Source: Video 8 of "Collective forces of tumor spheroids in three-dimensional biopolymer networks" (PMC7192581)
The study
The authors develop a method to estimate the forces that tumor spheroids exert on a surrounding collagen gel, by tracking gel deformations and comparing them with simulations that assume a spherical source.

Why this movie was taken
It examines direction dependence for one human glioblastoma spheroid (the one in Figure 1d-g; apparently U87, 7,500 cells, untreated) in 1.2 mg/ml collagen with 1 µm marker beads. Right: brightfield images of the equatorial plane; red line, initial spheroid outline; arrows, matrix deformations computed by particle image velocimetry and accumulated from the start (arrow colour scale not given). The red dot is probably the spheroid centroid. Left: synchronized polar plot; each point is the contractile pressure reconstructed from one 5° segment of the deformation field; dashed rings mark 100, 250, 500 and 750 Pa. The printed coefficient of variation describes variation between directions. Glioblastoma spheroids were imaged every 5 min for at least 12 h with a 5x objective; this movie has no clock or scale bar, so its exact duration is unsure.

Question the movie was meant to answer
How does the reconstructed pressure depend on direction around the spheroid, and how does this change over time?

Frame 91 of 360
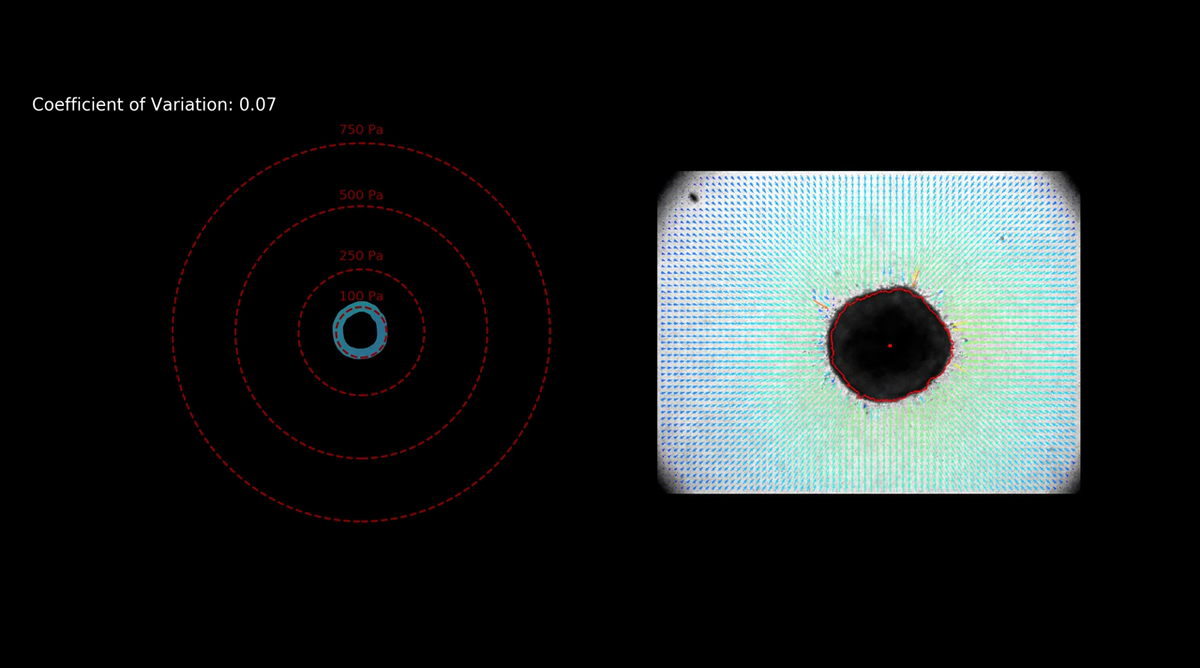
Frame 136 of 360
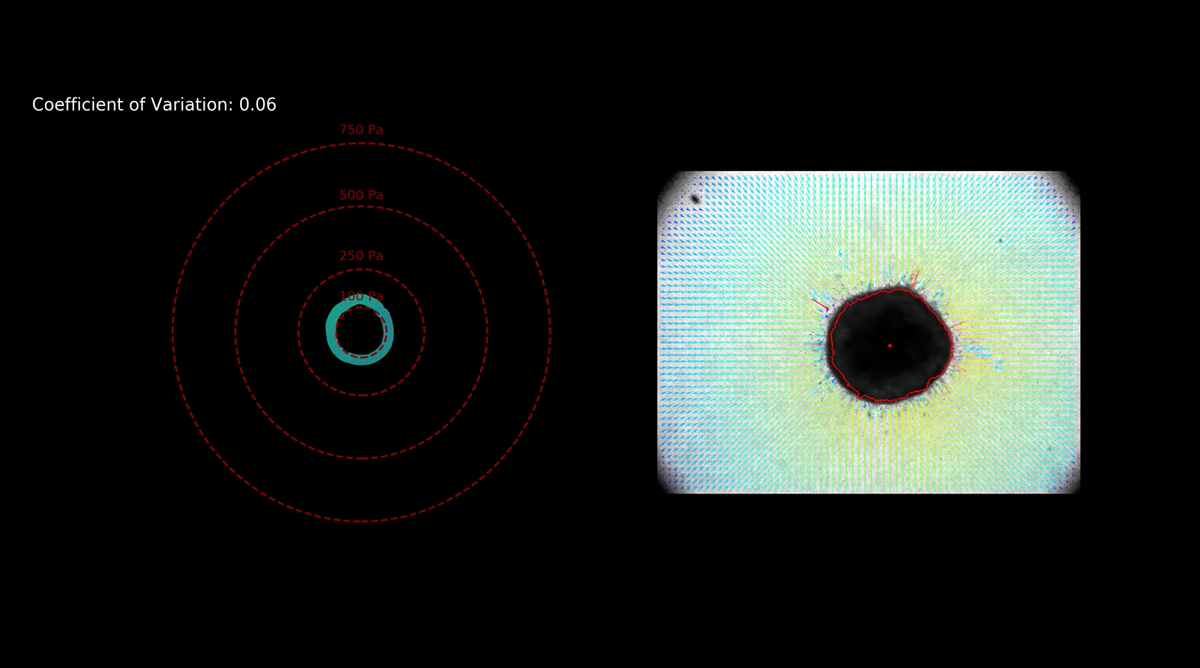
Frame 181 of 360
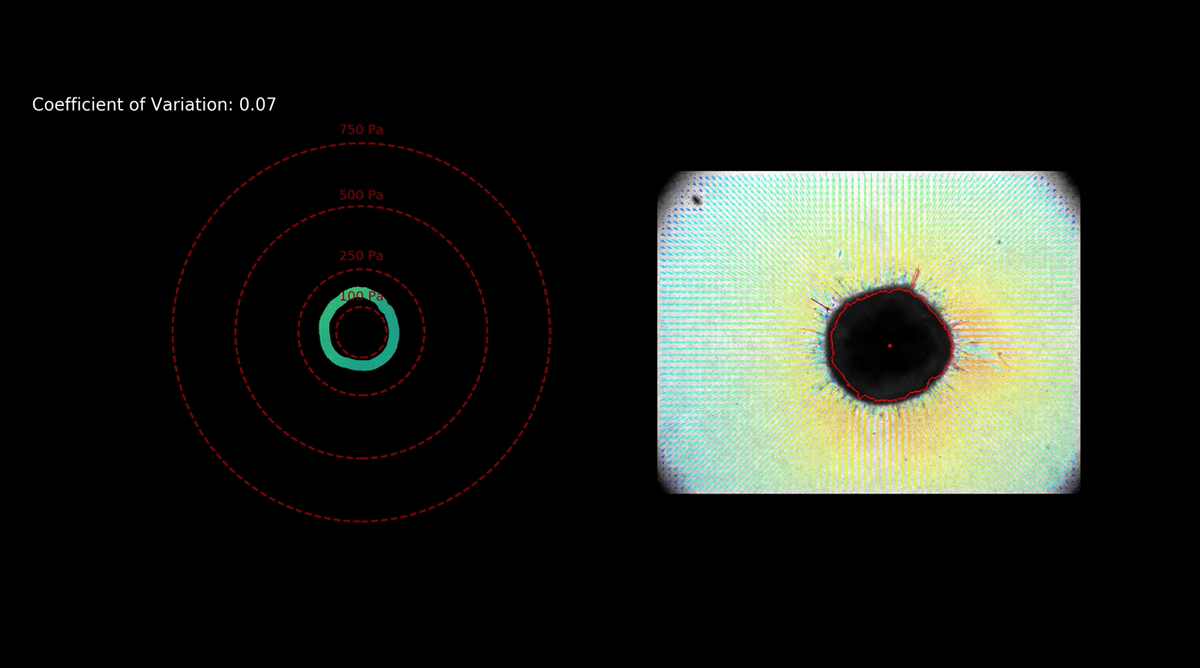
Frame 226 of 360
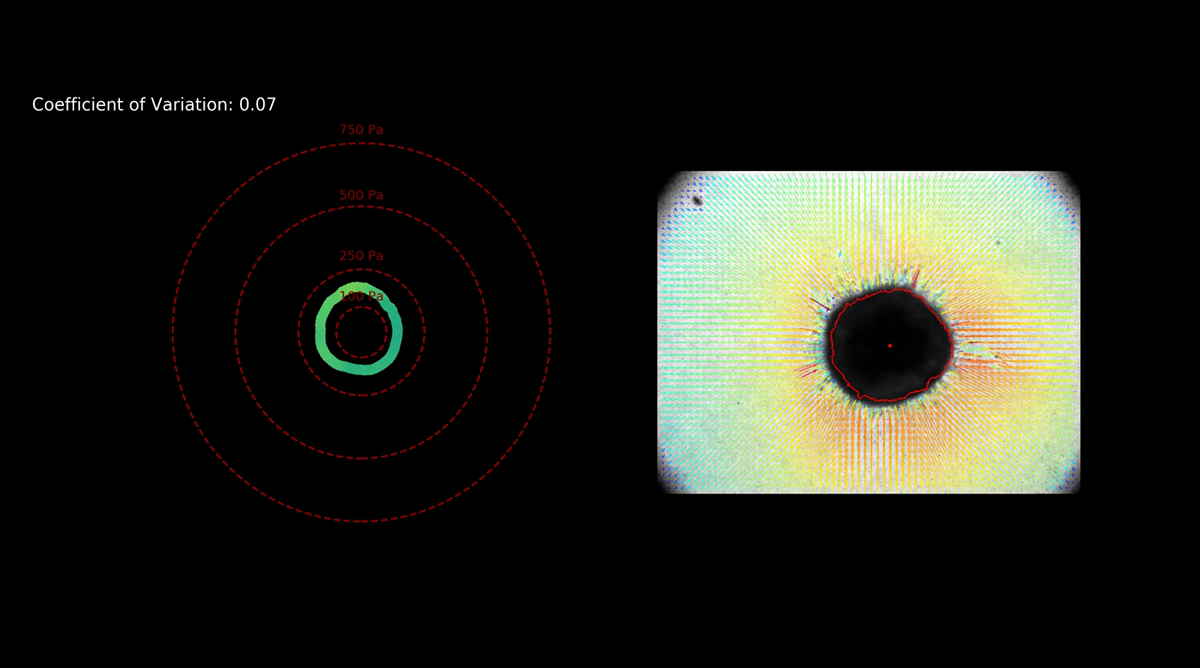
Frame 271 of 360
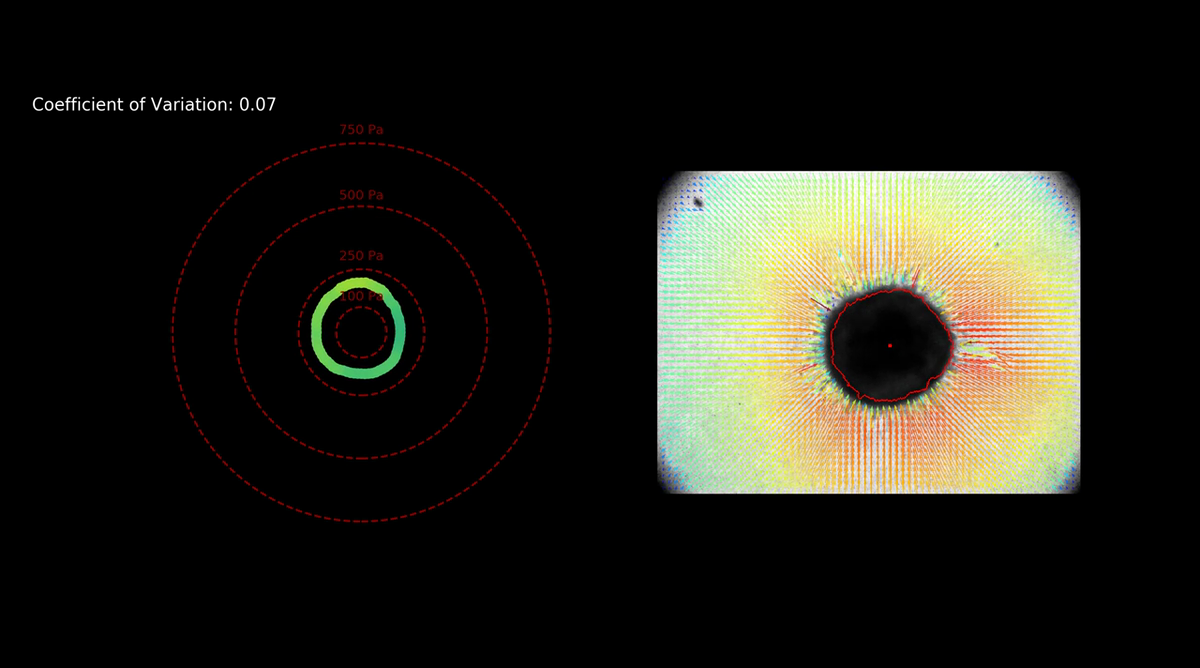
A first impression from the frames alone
The tumour body widens while it reels collagen inward. Seen: the dark body extends beyond its initial outline by about frame 91 and ends nearly a fifth larger in area, while the gel around it moves inward throughout and the pressure rises. A simple contracting ball would shrink with the gel. Inference: rim cells may pull fibres in while spreading outward along them, so that traction comes from a surface layer moving over the matrix. Accumulated collagen, proliferation, flattening or edge blur could also add dark area. Growth almost stops after about frame 316 while pressure still rises, so the two are not rigidly linked.

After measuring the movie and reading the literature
Tumour ball widens while pulling collagen inward
A ball of brain-tumour cells grows by about a third in outline area over about 12 hours while the gel around it moves steadily inward, something the paper's own figures display and earlier work describes; why it widens was not tested.

Cause is the untested part: there are no nuclei, no depth, no proliferation block and no contractility inhibitor in these movies.

What is seen is solid. In this one U87 spheroid the dark outline expands on every side from the first hour and ends about a third larger in area (x1.32-1.36 at mid-level contours), while the printed arrows point inward and pressure climbs to about 207 Pa. Against the drawn outline the gain is smaller and threshold-dependent, about 5-25%. Softening of the edge is real, but numerical blur reduces half-maximum area. The supposed stop after frame 316 is gradual slowing.

Widening of at least 20% appears in 4 of 5 other movies, one spheroid each, and is absent in A172 (+3%). Beads moved inward in all 4 movies where I tracked them. Kymographs of a second U87 spheroid show bead tracks sloping in and meeting a rim that slopes out.

Pull alone does not widen the body. A172 gel at 1.5 radii moved in by 0.27 R0 with +3% area, U87 gel by 0.29 R0 with +31%; the triple-negative spheroid drew gel in by 0.40 R0 over 8 h with no widening. At one spheroid volume of overrun gel U87 had gained 13%, A172 3%, so compacted collagen is a poor explanation for the extra dark area. Against an easy reading, A172 overran only half as much gel in total, and paused before pulling late, so its widening might merely lag. One spheroid per line cannot establish a line difference.

Why U87 widens is inference. The paper's DNA assay gives 104% more cells in 24 h in collagen, which would enlarge area by 27% at 12 h under simple assumptions, but only 6% at 3 h where 14.5% was measured. Proliferation plus early surface spreading is the likeliest account (about 0.6). Flattening cannot be excluded. The first reader's idea of rim cells advancing while hauling fibres in is compatible but not demonstrated.

The source paper displays the result without discussing it: Figure 1d-g re-segments this spheroid's growing outline, and Figure 3a shows a triple-negative spheroid far beyond its initial outline with inward bead tracks. Kopanska et al. (PMC4896628) described simultaneous growth and collagen contraction, and PMC11069407 reported expansion with inward gel in drug-treated glioblastoma spheroids. The finding is real and already known; only the U87/A172 contrast is left to test.

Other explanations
Proliferation as sole cause (0.15): size nearly enough at 12 h, time course too slow at 3 h.
Rim-cell spreading as sole cause, the first reader's reading (0.1): fits early timing and strands; cannot ignore a doubling cell number; rim cells were not tracked.
Compacted collagen as the dark rim, main cause (0.08). Against: at about one initial spheroid volume of overrun gel U87 is +13% and A172 +3%; triple-negative overruns 1.7 volumes with -1% area. For: over 12 h U87 overran twice as much gel as A172 (1.94 against 0.96 volumes), so total imports were not equal, although overrun volume partly counts the rim's own advance.
Flattening without volume gain (main cause 0.07; contribution 0.2): untestable in one plane.
Defocus (0.03 as main cause): wrong sign at half maximum; far-field bead contrast in Video 3 does not fall (0.043 to 0.055). In Video 4 bead contrast falls late (0.054 to 0.043) and in Video 12 from 0.075 to 0.051, so late areas there are less safe.
Cell swelling or lower surface tension (as in PMC11069407): possible, untested.

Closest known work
PMC4896628 (opened; Kopanska 2016, cited by the source): the nearest. CT26 spheroids increase in size while collagen is pulled toward them; 'simultaneous contraction of the ECM and tumor growth' is in the abstract. Differs: collagen within about 30 µm was pushed outward there; beads here go inward up to the tracked limit near the rim.
PMC11069407 (opened; 2024): glioblastoma spheroids under YU252 expand (135 to 146 µm) while gel moves inward and beads gather at the rim; called a seeming incompatibility and modelled. Differs: their untreated control shrinks (223 to 211 µm).
PMC7854660 (opened): collagen drawn toward co-culture spheroids; no size comparison in the passages read.
PMC13738475: only title and abstract opening seen.
Left as new: only the U87/A172 contrast, one spheroid each.

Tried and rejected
Fixed thresholds with arrows present, replaced by radial half-maximum. Defocus as cause of half-maximum growth: rejected. Drift: rejected. Abrupt growth stop at 316: not found. Earlier statement that A172 imports the same gel: narrowed, since displacement at 1.5 R0 is similar but overrun volume is about half. Colour extent of the polar ring and a red-outline fill in a check were wrong (right panel and background included) and redone in a check. Velocities are constant-extrapolated inside the innermost tracking radius (about 10-55 px outside the initial rim, depending on the movie), so near-rim numbers for Luminal B and triple-negative are the least certain. Video 4 at 24 h includes invading cells, so +124% is not a compact body.

